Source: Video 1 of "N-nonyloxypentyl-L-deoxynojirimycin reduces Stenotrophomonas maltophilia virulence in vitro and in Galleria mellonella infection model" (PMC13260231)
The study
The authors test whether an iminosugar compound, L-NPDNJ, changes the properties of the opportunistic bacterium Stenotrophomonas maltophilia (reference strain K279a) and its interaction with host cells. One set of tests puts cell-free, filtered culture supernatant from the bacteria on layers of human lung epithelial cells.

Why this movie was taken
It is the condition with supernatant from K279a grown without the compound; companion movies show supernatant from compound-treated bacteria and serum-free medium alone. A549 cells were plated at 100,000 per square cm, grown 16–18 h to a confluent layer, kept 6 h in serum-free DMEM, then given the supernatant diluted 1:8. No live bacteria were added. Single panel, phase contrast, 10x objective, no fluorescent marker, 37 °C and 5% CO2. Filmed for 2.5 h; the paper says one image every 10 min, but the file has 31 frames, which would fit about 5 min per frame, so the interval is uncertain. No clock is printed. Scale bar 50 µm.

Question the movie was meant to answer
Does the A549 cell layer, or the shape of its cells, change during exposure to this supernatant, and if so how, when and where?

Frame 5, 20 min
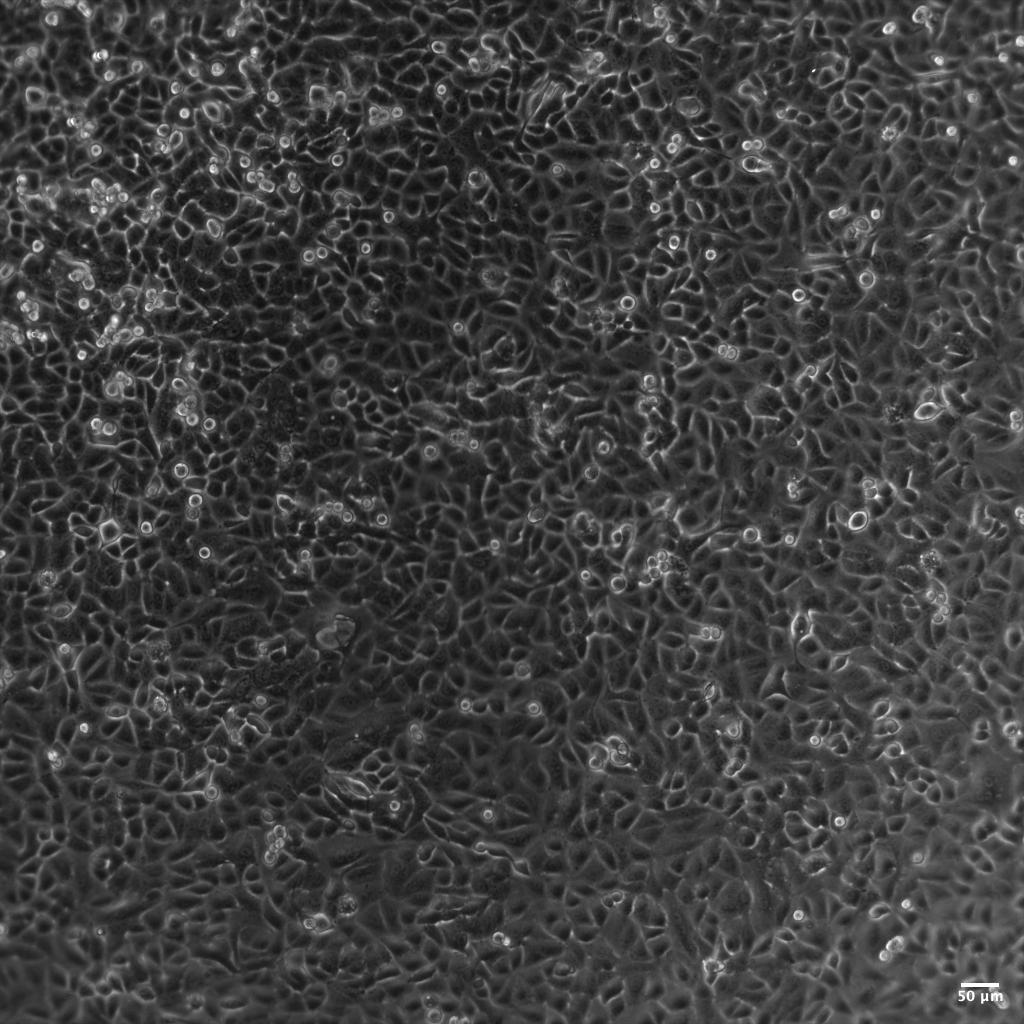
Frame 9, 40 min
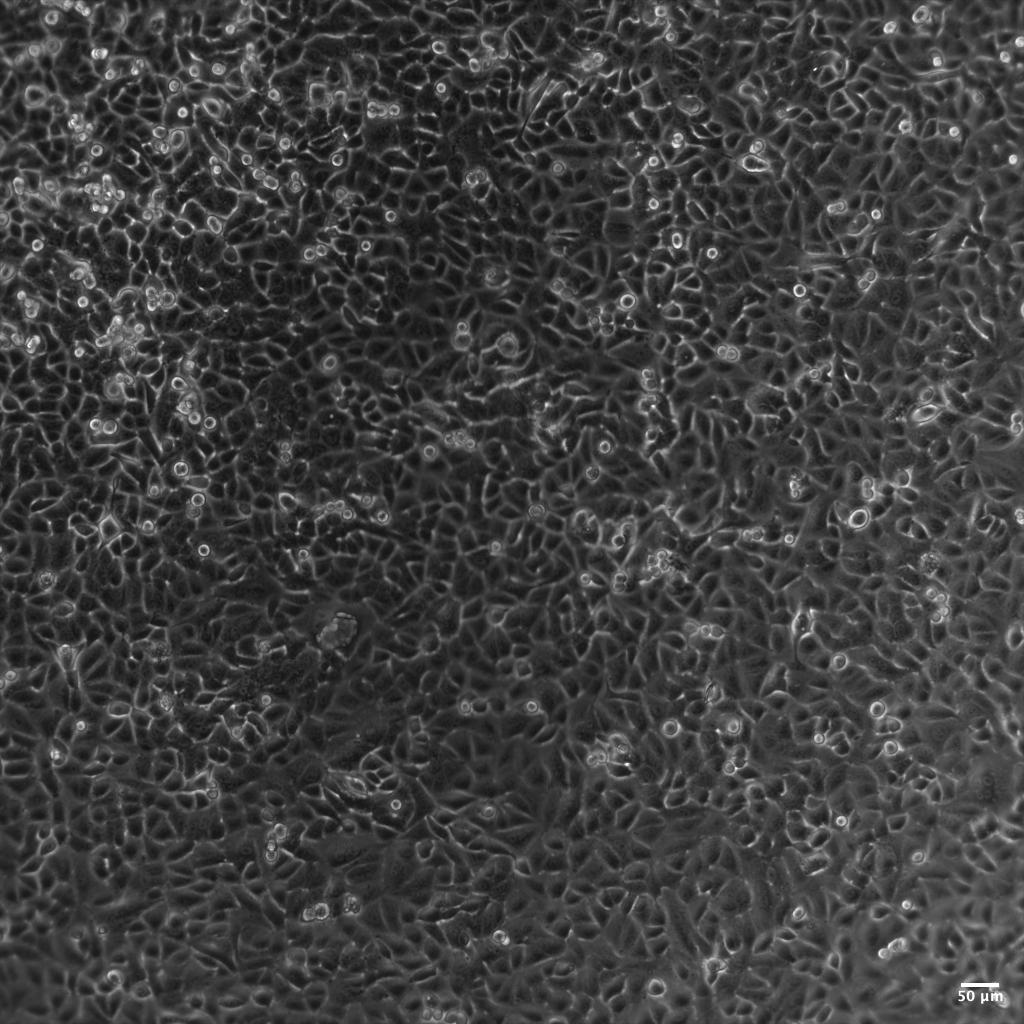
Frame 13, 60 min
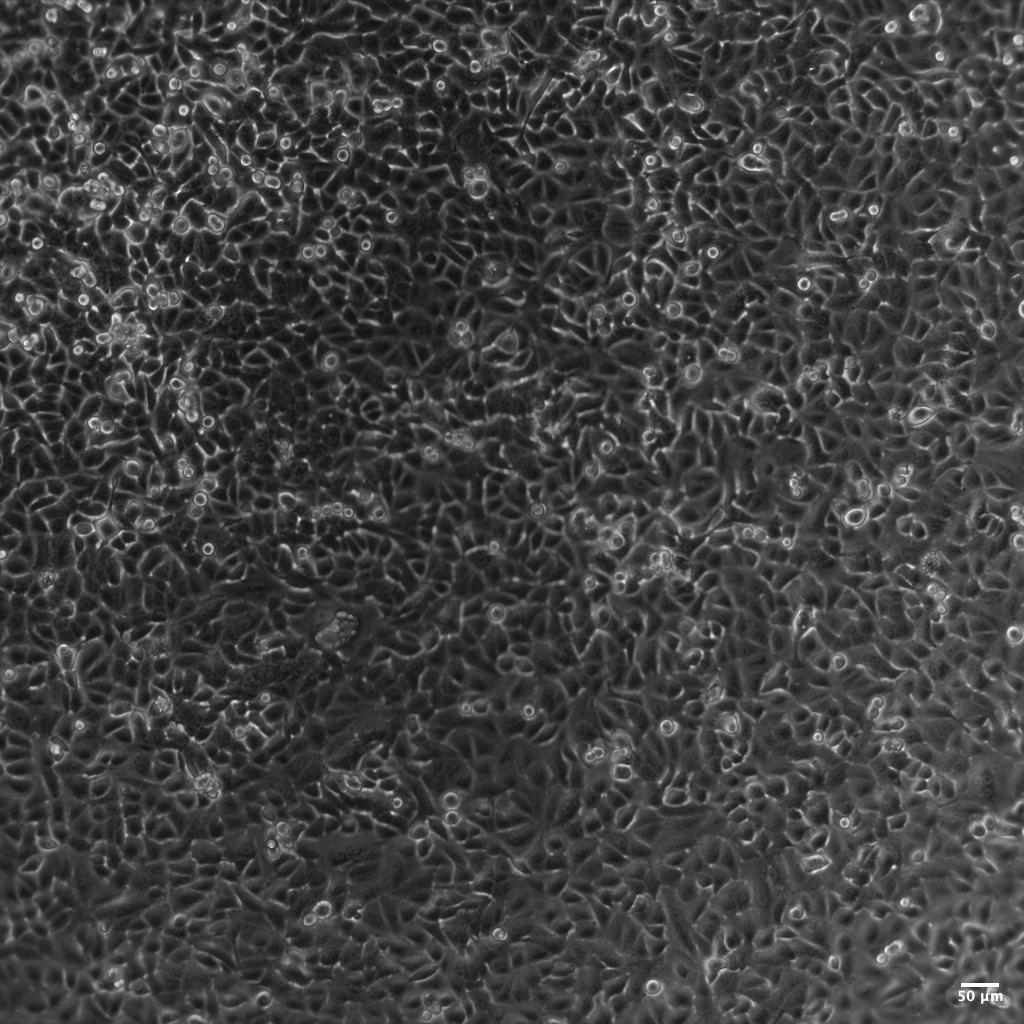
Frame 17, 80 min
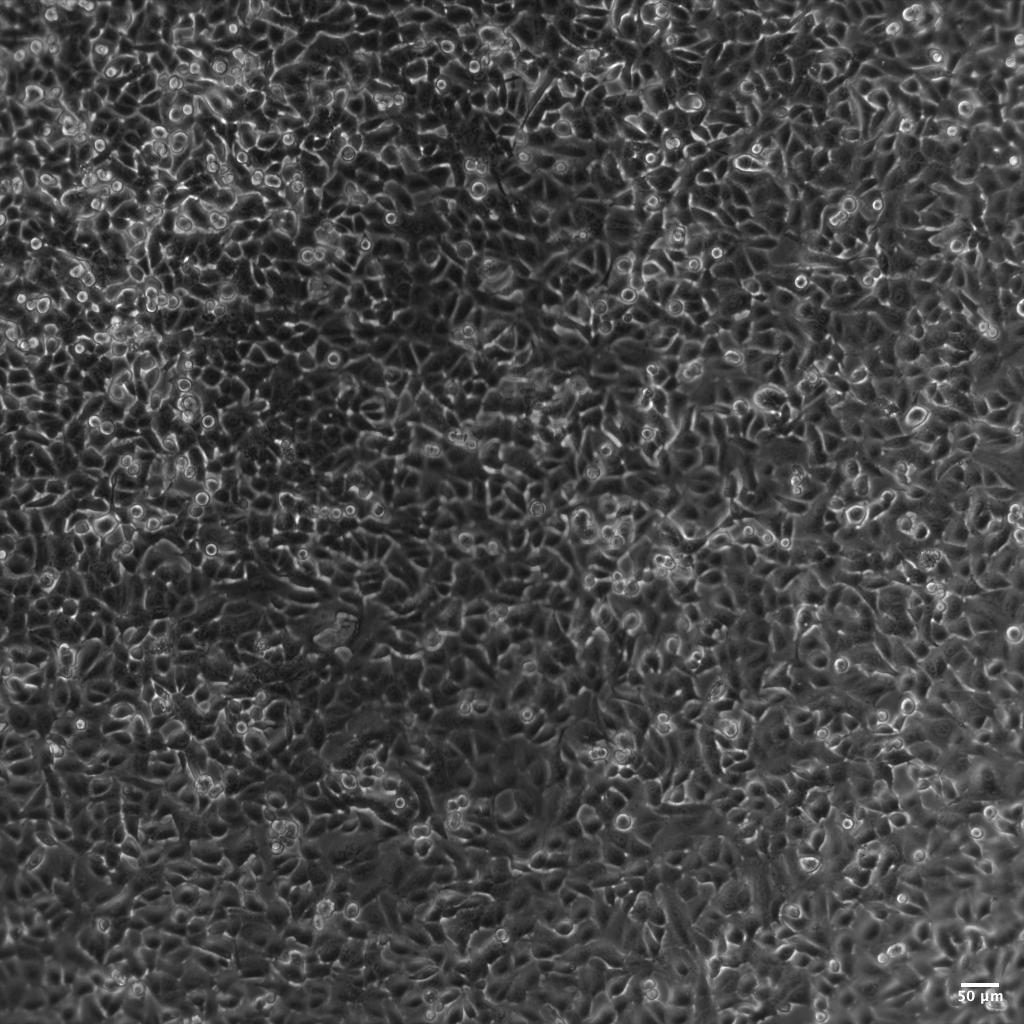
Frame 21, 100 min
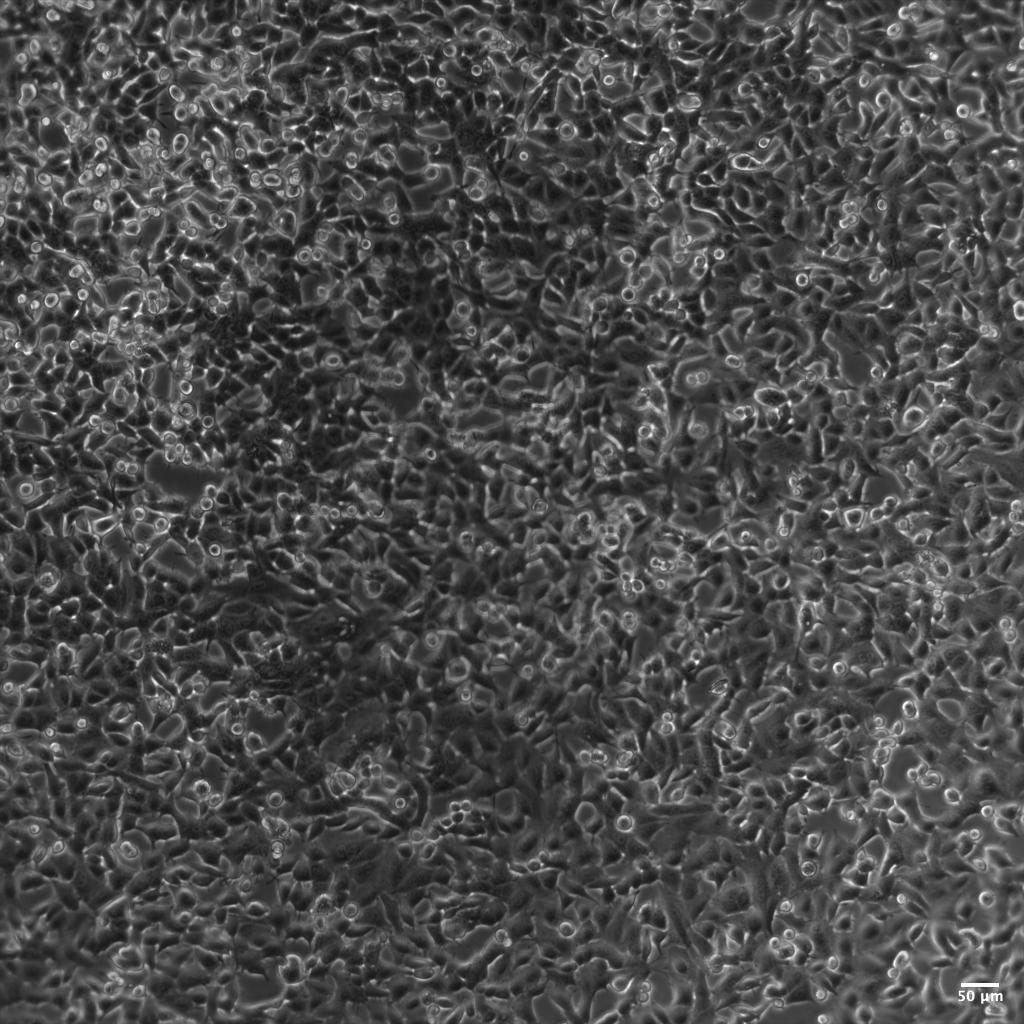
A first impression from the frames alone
The first rupture opens where a single cell had just turned grainy and crumpled. Round cells sit at this spot from 0 min. At about 50-70 min one of them appears enlarged and grainy, probably blebbing or dying, and the first patch of bare floor opens beside it at about 75-80 min. Similar grainy or bright round cells elsewhere in the close-up do not open a gap at that time. The notes argue against damage spreading from dying cells, but one weak cell can still act as a nucleation defect in a sheet already under tension: the dissolved factor would set when the layer fails and local defects where it first fails. The co-location is one case and may be chance, given how many bright cells lie in this region.

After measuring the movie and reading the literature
No clear sign that grainy cells start holes
A round cell beside one early hole in the lung-cell layer split into two like a dividing cell, and over 178 hole origins the holes did not start nearer to ring-shaped round cells than random spots do, though a small link with grainy or paired cells is not excluded.

A confluent A549 layer given K279a supernatant stays closed for about an hour, then opens into a net of cords. The first reader proposed that the first hole opened where one cell had just turned grainy and crumpled, as if a failing cell seeded the tear.

Locally this is partly right. At the inner side of the left-edge cluster, round cells are present from the start, one changes shape at 50-55 min, and bare floor appears beside it at about 65-80 min. But that cell goes from sphere to figure-of-eight to two small spheres still present at frame 20, the course of a division. The floor is uncovered by a flat neighbour contracting sideways. At the other place that fits, a cell rounds for about 35 min and becomes a grainy doublet, but the hole opens about 45 um away. Division is inferred from shape; no nuclear or death marker exists.

Nor is there one first rupture: of 178 origins, four are dated by frame 16 and 26 by frame 20, scattered over the field.

Do holes start near round cells? For ring-shaped cells, no: 41.9 px against 40.5 for nearby random points, and 27% against 28% within 28 px. Fifty-three origins in the second supernatant movie agree. The medium-only layer keeps many round cells without failing. This test is limited: the detector misses doublets and grainy bodies, including one beside an early gap.

Hand scoring covers those, and leans the other way. Grainy or doublet cells lay within 28 px of 15 of 46 origins against 6 of 46 random points, p=0.045. The first batch (8/22 against 2/22) was imperfectly blind; the fresh one gave 7/24 against 4/24, p=0.49. Clear divisions were 5/46 against 3/46. Texture near early origins was raised at 35-55 min and early in video 2, but in the main movie mostly fell away once points were matched to cell borders, one frame of four staying at p=0.038. These are uncorrected p values from many tests.

The best account, about 70% likely, is ordinary: a dissolved factor, probably protease, loosens the whole layer, flat cells contract, and borders part in many places. A weak bias towards grainy, dividing or crowded spots remains possible and unproven. The paper shows only start and end images and one end-point area. Detachment by this supernatant is known, as are small leaks beside dividing cells in another system. Nuclear and death markers over several fields would decide.

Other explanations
(1) A dying or blebbing cell is the nucleation defect. FOR: a grainy body near both candidate sites; pooled 15/46 vs 6/46. AGAINST: site L splits into two persisting rings, site R rounds for about 35 min then forms a doublet; death unmarked. About 7%. (2) A dividing cell biases where some early gaps open. FOR: 3 of the first 9 listed origins, (883,482), (892,700) and (185,485), have a splitting or doublet cell within about 28 px beforehand (picked by eye); mitotic leaks are known in MDCK. AGAINST: clear divisions 5/46 vs 3/46; fresh batch 1/24 vs 1/24. About 10%. (3) Grainy and textured spots mark crowded, piled-up or already contracting places that fail early for their own reasons. FOR: texture raised before failure in videos 1 and 2. AGAINST: mostly lost on border matching in video 1. About 13%. (4) Imaging artefact: not for the gaps themselves.

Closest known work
Nearest for the outcome: PMC7053507 (opened), K279a supernatant makes CFBE41o- airway cells condense, round and detach, reversed by a serine protease inhibitor; it also cites StmPr1/StmPr2 detaching A549 cells. Differs: other cell line, 16 h, no gap origins. Nearest for the idea: PMC11744050 (opened), many junction leaks around mitotic MDCK cells, especially telophase; differs: tiny leaks, no bacterial factor, no sheet failure. PMC11525174 (opened): stretched MDCK layers crack mostly from free edges and along cell interfaces; suspended sheets. PMC13469578 (opened): model of spontaneous holes; it cites experiments in which division was not needed. Left as new: only an unproven bias of early gap sites towards grainy or doublet cells.

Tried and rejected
Ring detection at two thresholds, lags 4 and 8, fixed frame 10, global and local nulls: no significant excess, one subset below chance; blind to doublets. Texture: raised at first, much weaker after border matching. Many tests were run without correction for their number, so single p values near 0.04 are weak either way. Hand scoring was by one reader; batch 1 imperfectly blind. One distance run gave no output and was redone. Gap detector misses small gaps and has a background of about 0.1-0.19% before failure. Not run: hand scoring in video 2, division rate in video 3.

